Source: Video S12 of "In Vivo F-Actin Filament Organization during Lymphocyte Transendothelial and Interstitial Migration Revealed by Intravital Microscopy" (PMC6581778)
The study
The authors use confocal intravital microscopy of the inguinal lymph node in living mice to film lymphocytes at high endothelial venules (HEVs), the vessels through which they enter the node, and to study what F-actin does in them.

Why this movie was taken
It belongs to the tests of actin inhibitors. Lymphocytes from LifeAct-GFP mice (LifeAct binds F-actin) were split into two groups: untreated cells (green only), and cells pretreated with latrunculin B, which blocks new actin polymerization by sequestering actin monomers, and stained with CellTracker Orange (magenta; these also carry LifeAct-GFP). Both were injected into a wild-type mouse whose HEV is outlined by Alexa Fluor-647 anti-PECAM-1 antibody (indigo). The drug washes out progressively after transfer. Single panel, about 40X; the caption gives one frame per 30 s, the printed clock runs from 0 to about 60 min. The clock's zero relative to cell injection is not stated. Scale bar 40 µm.

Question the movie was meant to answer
How do untreated and latrunculin B-treated lymphocytes interact with the inner wall of the HEV, and do the two groups differ?

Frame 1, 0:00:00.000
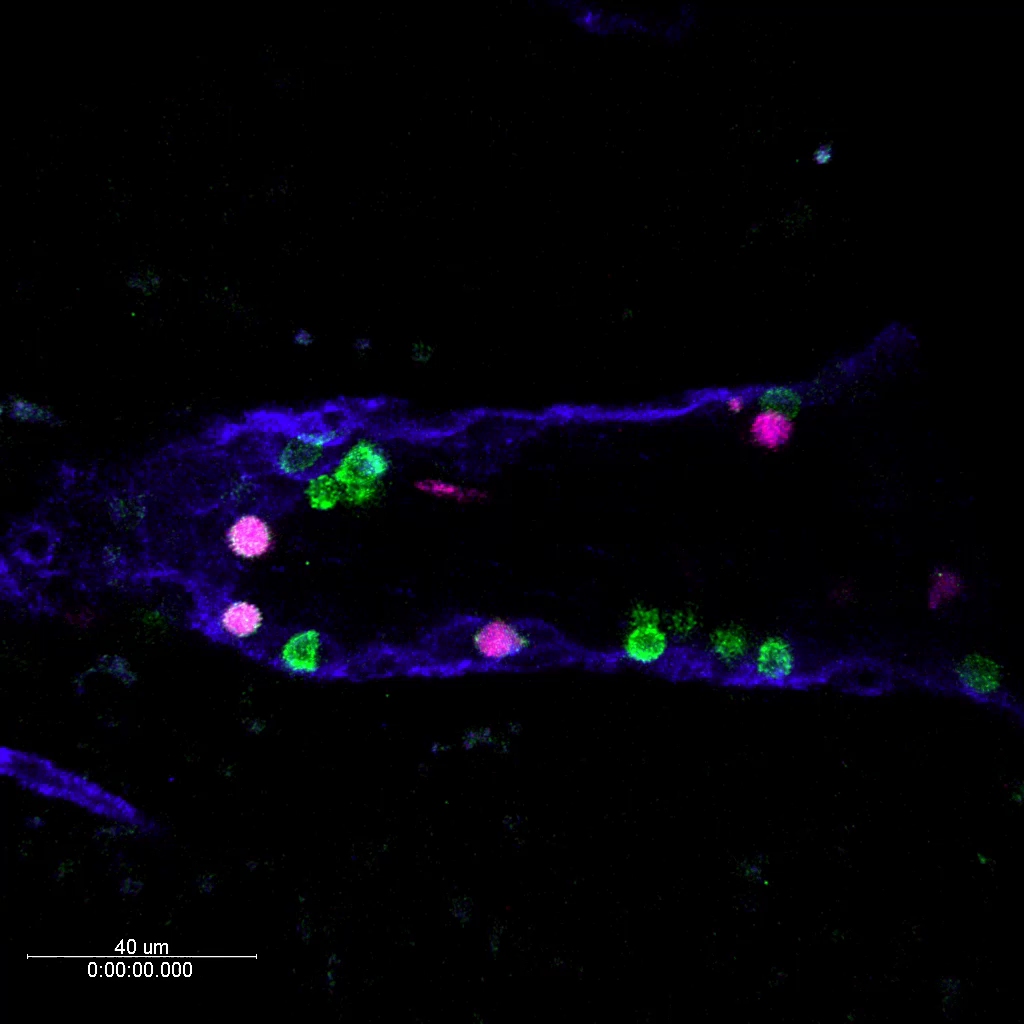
The high endothelial venule is the lymph node's entry port for blood-borne lymphocytes. From other work, lymphocytes tether and roll through L-selectin binding to sugar ligands on the endothelium. CCL21 acting on CCR7 then activates LFA-1, which grips ICAM-1, and the arrested cell flattens, crawls and squeezes through the wall. Crawling and squeezing should depend most on new actin polymerization, while capture may need it less; mixing untreated and latrunculin B-treated cells in one vessel tests this under identical flow and chemokine. Drug washout means the treated cells may recover.

Both groups are already held at the wall, so capture has not been abolished by the drug. PECAM-1 outlines a lumen roughly 40 µm wide, with lymphocytes along both sides and none clearly out in the tissue. Several untreated cells show LifeAct-GFP concentrated in a cortical rim, and one on the lower wall is wedge-shaped, suggesting a polarized, spreading cell. Most treated cells are nearly spherical, as expected if they cannot build protrusions, though a single frame cannot show whether they are firmly arrested. The thin CellTracker streak in the lumen is probably a treated cell swept along by blood during the scan, a sign that flow is running.

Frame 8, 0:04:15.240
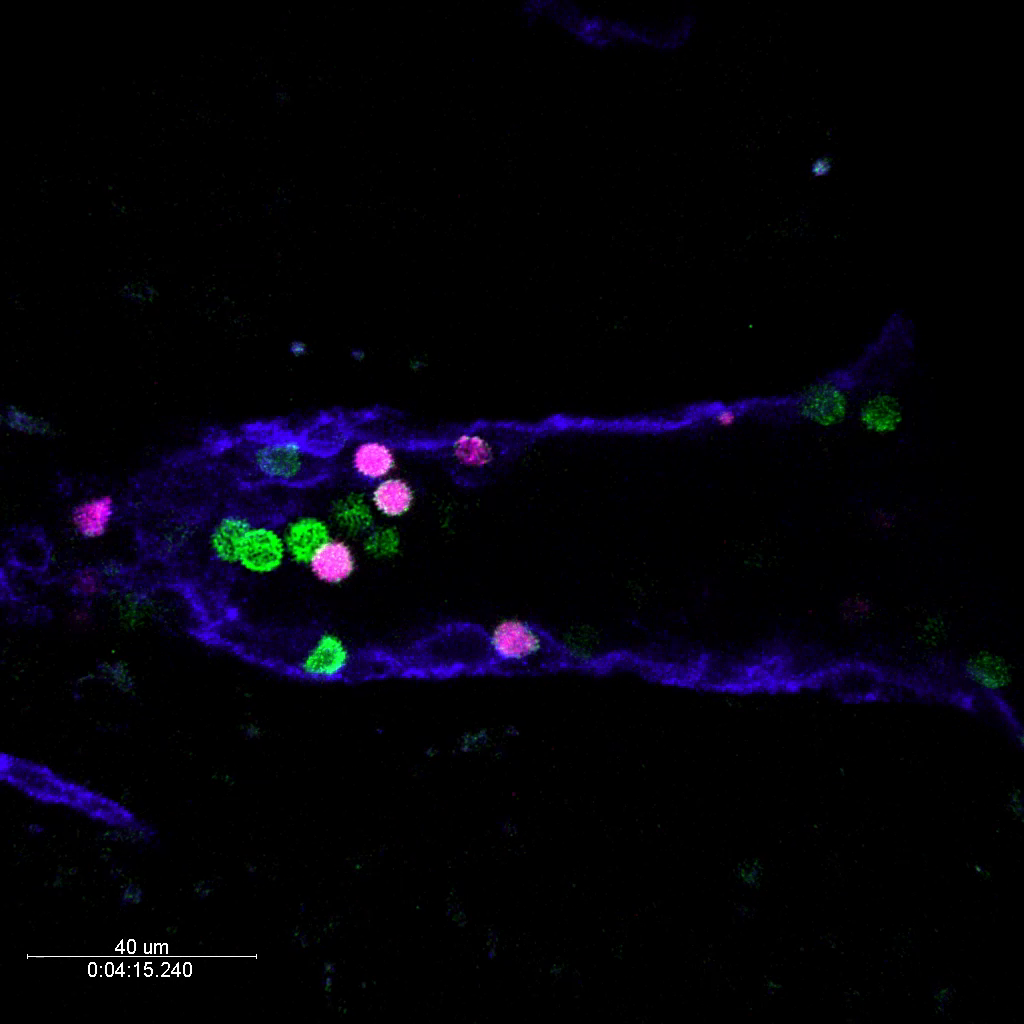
Lymphocytes are exchanging rapidly at the vessel wall, and latrunculin B-treated cells still join in, so capture and short-term holding persist despite the drug. One newly arrived treated cell stays put from about 2:26 to 3:39, and another on the lower wall barely moves throughout. Others hold less securely: the treated cell on the upper wall is gone by 1:49, and one near the narrow end creeps, then jumps about 18 µm in 36 s and is gone by the next frame. A third slides about 15 µm while remaining round, probably dragged by flow toward the wide end rather than crawling.

The wedge-shaped untreated cell travels only about 4 µm but keeps changing shape, supporting active cortical remodelling, and another briefly becomes spindle-shaped on the upper wall. A LifeAct-bright untreated cell appears by 1:12 in a notch on the tissue side of the PECAM-1 line at the narrow end, either already out or in a wall pocket; its passage there is not seen. Untreated cells are also lost from the lower wall, so detachment is not unique to the drug. The round untreated cells now clustered around a treated one are recent arrivals that have not spread.

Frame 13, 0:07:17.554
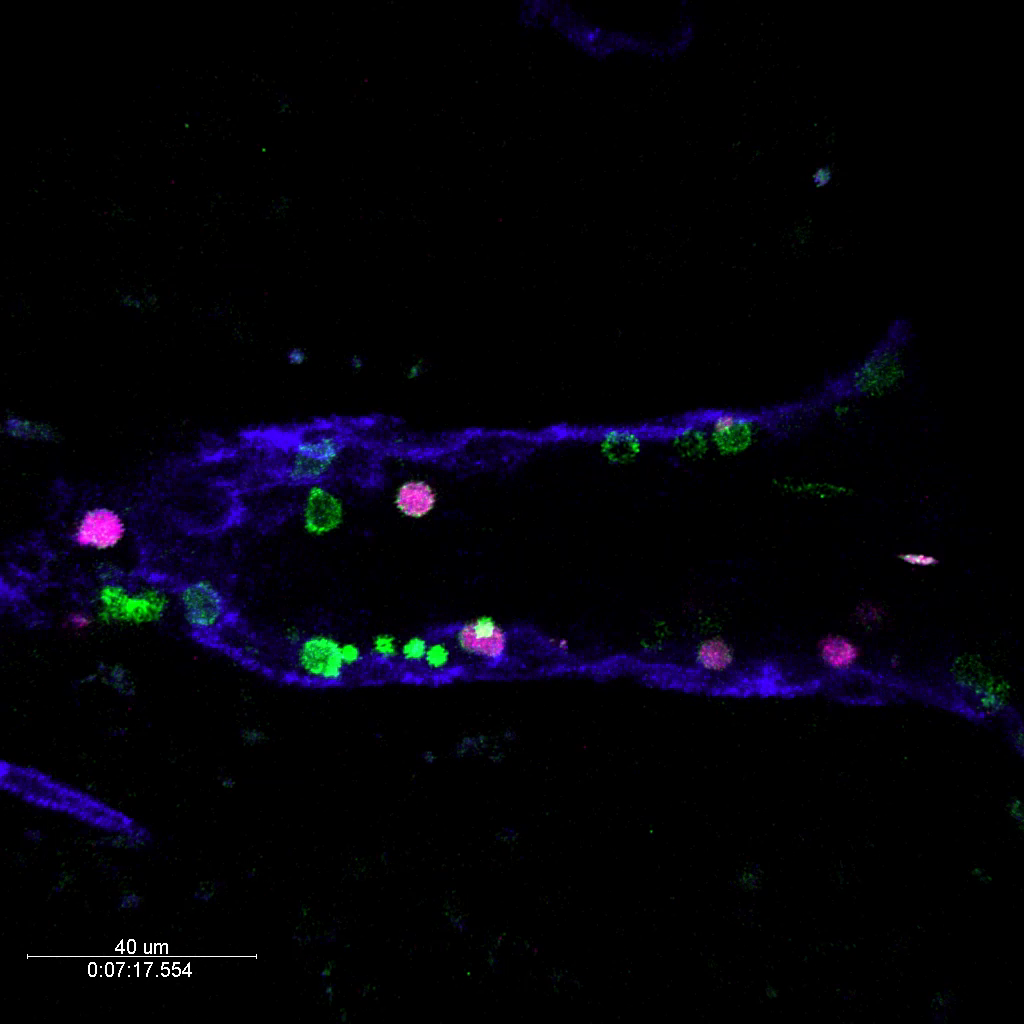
The wall is sorting lymphocytes into transient visitors and longer-held cells, and both groups supply each kind. Most of the round untreated cluster is gone within 36 s, while its treated neighbour stays until at least 5:28. Two treated cells remain together near the upper wall until 6:04; one is then lost and the other shifts only about 4 µm. Rounded, drug-treated cells can therefore hold for minutes, probably through adhesion that needs little new actin.

An untreated cell follows the upper wall around its bend, away from the narrow end, at roughly 4 µm/min, a pace that suits crawling better than rolling. The LifeAct-bright untreated cell in the notch outside the narrow end stretches to about 11 µm by 7:17. More surprisingly, the treated cell on the lower wall elongates after 5:28 and creeps about 5 µm toward the narrow end, opposite to the earlier treated-cell slide. This may be early recovery of motility as the drug washes out.

The formerly wedge-shaped untreated cell rounds up but stays anchored. At 7:17, small LifeAct-positive bodies span the gap to that treated cell: perhaps fragments or protrusions, or a moving cell sampled piecemeal by the scan. The bright patch on the treated cell is therefore not secure evidence of its own F-actin.

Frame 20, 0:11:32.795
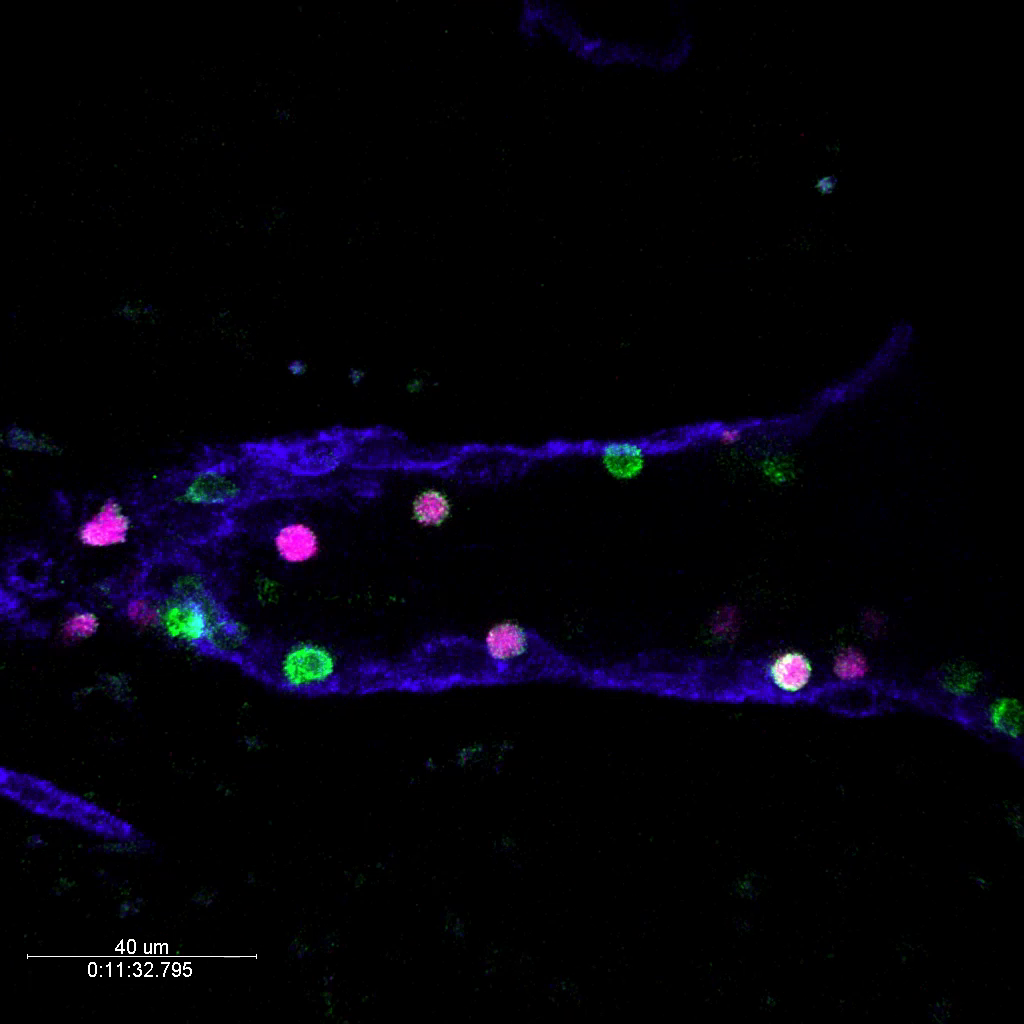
Adhesion and locomotion are now separating: several treated cells hold without travelling, while an untreated cell crawls about 18 µm along the upper wall toward the narrow end. It averages 4 µm/min and stays elongated, as expected if polarized actin assembly drives it.

By contrast, one treated cell on the lower wall, near the wide end, and another by the upper wall shift only 2–3 µm and remain mostly round, though the treated cell near it on the lower wall detaches by 8:30. The elongated treated cell stalls until 9:43, then rounds and moves about 5 µm back toward the wide end, weakening my suggestion of recovered motility. The treated cell at the narrow end becomes irregular and pointed almost in place, perhaps limited protrusive recovery.

The row of LifeAct-positive bodies gives way to one untreated cell by 7:54, so a moving cell captured piecemeal is now likeliest. Two new treated cells appear by 11:32, one with a LifeAct-rich rim, suggesting residual or recovering cortical F-actin. No cell is clearly seen crossing the wall.

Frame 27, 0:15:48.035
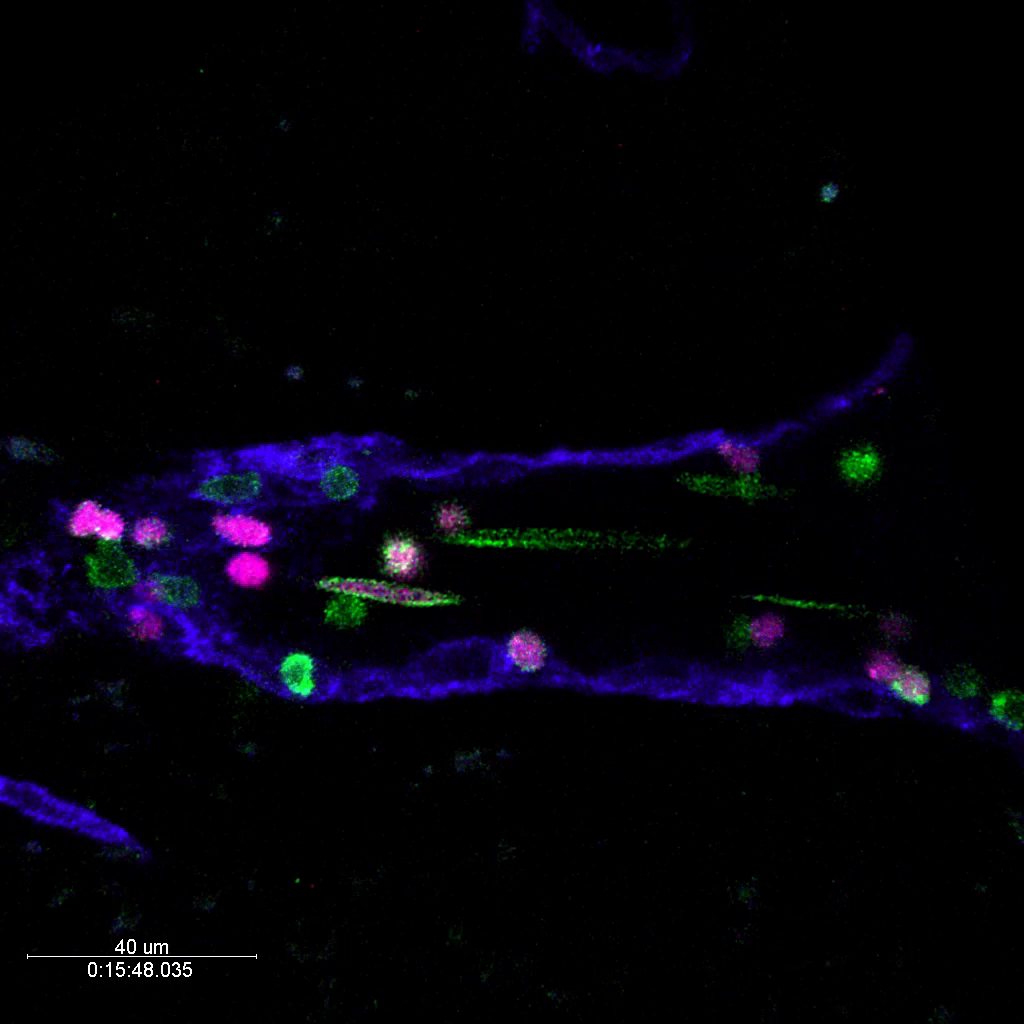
An untreated lymphocyte now completes what is probably the first exit whose outward step can be followed. A LifeAct-bright cell overlapping the PECAM-1 line near the narrow end at 11:32 bulges toward the tissue by 12:09. At 12:45 its bright end still fills a notch in the wall while a dim body spreads beneath the PECAM-1 line, and by 13:22 it lies outside. It then fades, probably by leaving the focal plane. A shape change in little over a minute fits an actin-rich cell squeezing free. Its step from the lumen into the wall is not seen: no bright cell was there at 10:56, and it may have come from another depth.

No treated cell is seen to cross, though a dim one sits in the same notch from 11:32 onward. Another, round at 11:32, becomes pear-shaped, then irregular, and creeps about 10 µm toward the narrow end. This supports motility returning as latrunculin washes out, unevenly between cells: the round treated cell on the lower wall hardly moves, and another with a LifeAct-rich rim holds until at least 13:22, then detaches.

By 15:48 both groups are still arriving; the long streaks, one carrying CellTracker, are probably cells carried along during the scan rather than stretched cells.

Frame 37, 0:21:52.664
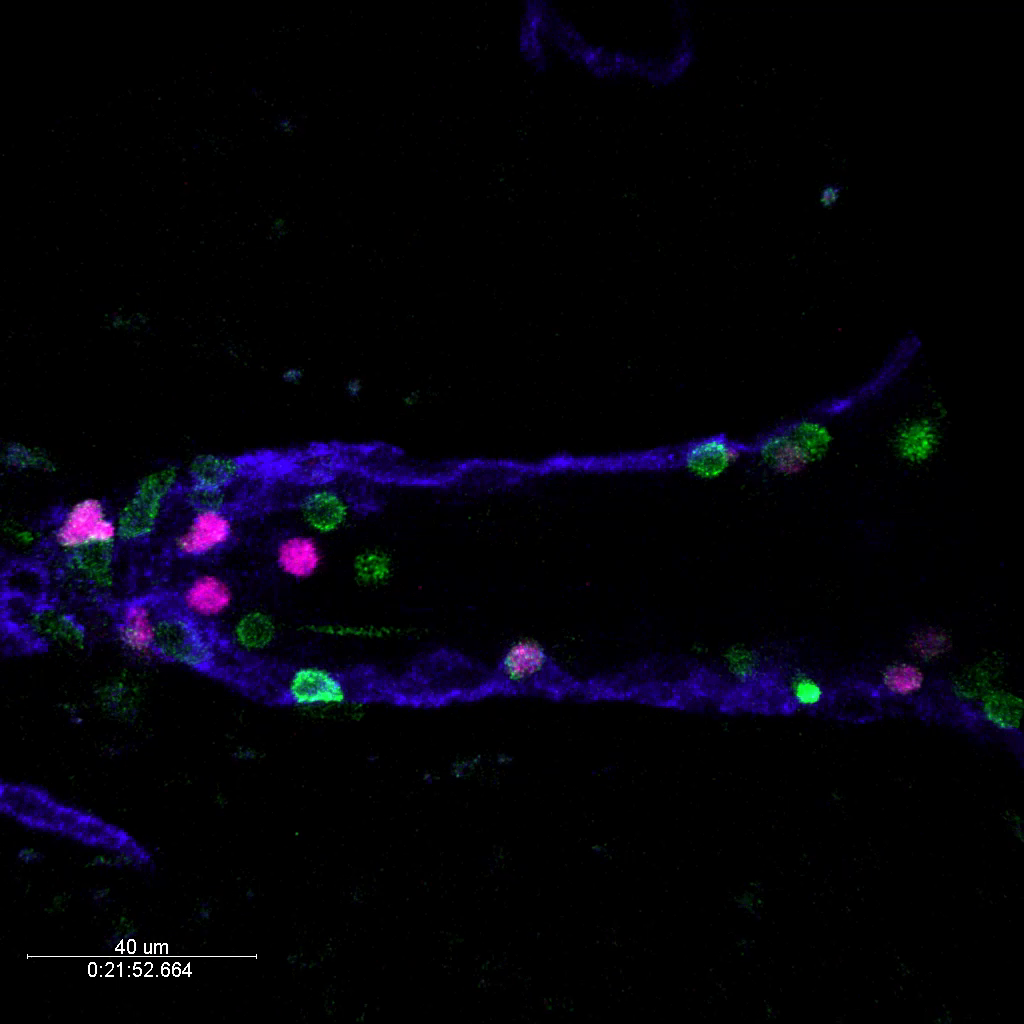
Untreated lymphocytes now show polarized actin at and beyond the vessel wall, while latrunculin B-treated cells mostly remain confined to the lumen or the wall itself. One LifeAct-bright untreated cell, just outside the lower wall near the narrow end by 17:00, may be the earlier crosser back in focus. It moves about 13 µm along the outer wall by 20:39, its brightest end mostly trailing, as if contracting a rear uropod. In other lymph nodes, exited lymphocytes crawl in a narrow channel between endothelium and reticular sheath (PMC9715433), which could explain this path. A second untreated cell flattens against the wall with LifeAct concentrated at its tissue-facing edge. Faint signal beneath it could be a probing protrusion, but its body has not crossed. A third stretches to about 15 µm across the upper narrow end, its tip reaching the outer PECAM-1 edge by 20:39: probably the start of an exit.

Treated cells still differ among themselves. One becomes pear-shaped and shifts about 6 µm toward the narrow end, consistent with partial recovery. Another stays round, drifts about 9 µm toward the wide end by 18:50, then holds, so its movement is probably passive. The lower-wall cell remains anchored throughout. One of two adjacent treated cells near the narrow end disappears by 20:39. No treated cell visibly crosses.

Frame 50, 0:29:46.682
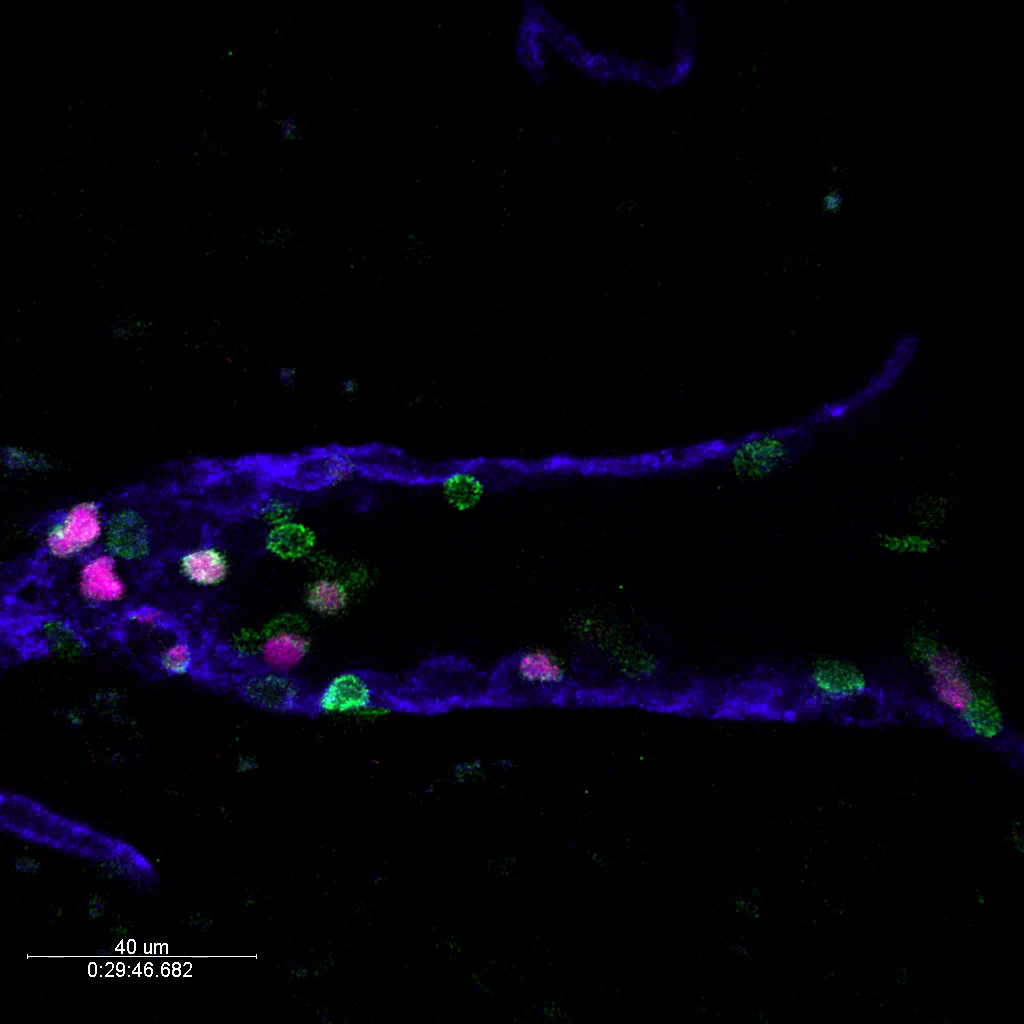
Some latrunculin B-treated lymphocytes are probably regaining actin-driven motility, but only untreated cells are clearly leaving the venule. The elongated untreated cell at the upper narrow end threads across the PECAM-1 line from about 22:29, lies almost wholly in the tissue by 24:18 and moves another 7 µm by 25:31. This is a second probable crossing and the clearest so far, and the cell keeps migrating at about 5–6 µm/min.

The strongest sign of drug washout is the pear-shaped treated cell, which becomes triangular, then elongated, and travels about 20 µm toward the narrow end at 2.5 µm/min, about half the exited cell's speed. Its shape changes argue for active crawling rather than drag. Recovery remains uneven: a nearby round treated cell slips about 14 µm toward the wide end after 27:20, another detaches by 24:18, and the lower-wall cell stays anchored. New treated cells are still captured, one holding from 25:31 onward.

The flattened untreated cell still has not crossed. In the wall notch at the narrow end, a LifeAct-positive process appears beside the dim treated cell at 24:54, and from 26:44 a small treated cell with a LifeAct rim lies within a ring of PECAM-1. It is probably in a wall pocket, but depth is uncertain.

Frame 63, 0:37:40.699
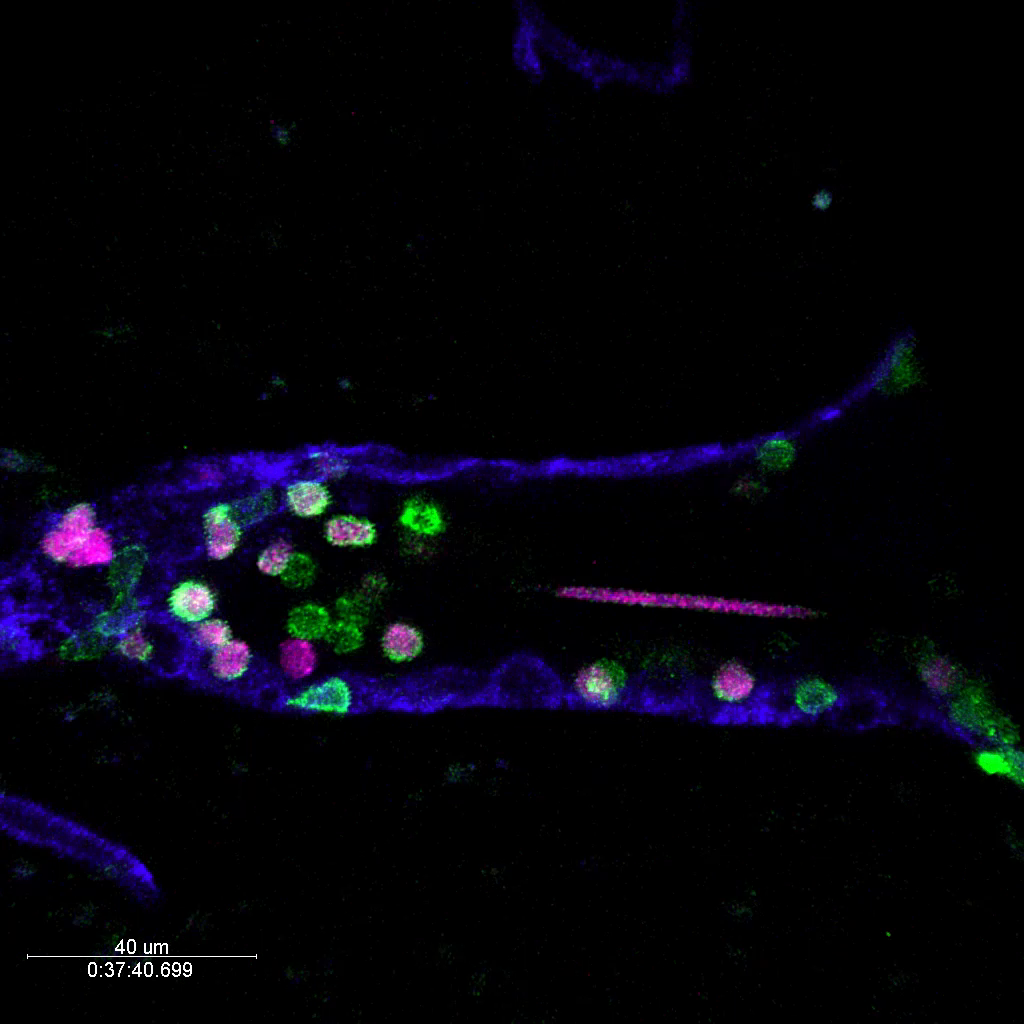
Latrunculin B-treated lymphocytes are collecting inside the narrow end, from about seven to nine by 37:04, so arrest is outpacing both detachment and exit. The dozen seen there at 37:40 include newcomers that may not hold. Many have a continuous LifeAct rim, suggesting residual or recovering cortical F-actin, but most stay round: a cortex alone does not provide the polarity needed to crawl.

Two round treated cells, one midway along the lower wall and one in the lumen, drift steadily about 11 and 15 µm toward the wide end, under 2 µm/min. This is probably slow slippage under flow on bonds that break and re-form. Recovery looks modest: one irregular treated cell shifts about 6 µm to join its neighbour.

Untreated cells elongate within the narrow-end wall, and a LifeAct-bright one makes a third probable crossing at the wide end: it lies within the PECAM-1 band at 35:14, stretches along it at 35:51 and is on the tissue side by 37:04–37:40. The wedge-shaped cell repeatedly reshapes, pointing along the wall, without crossing. In the PECAM-1 ring a second treated cell joins the first; both fade from the section by 37:04 and one reappears beside the ring at 37:40. None shows up in the tissue, so pocket entry is possible but exit unproven.

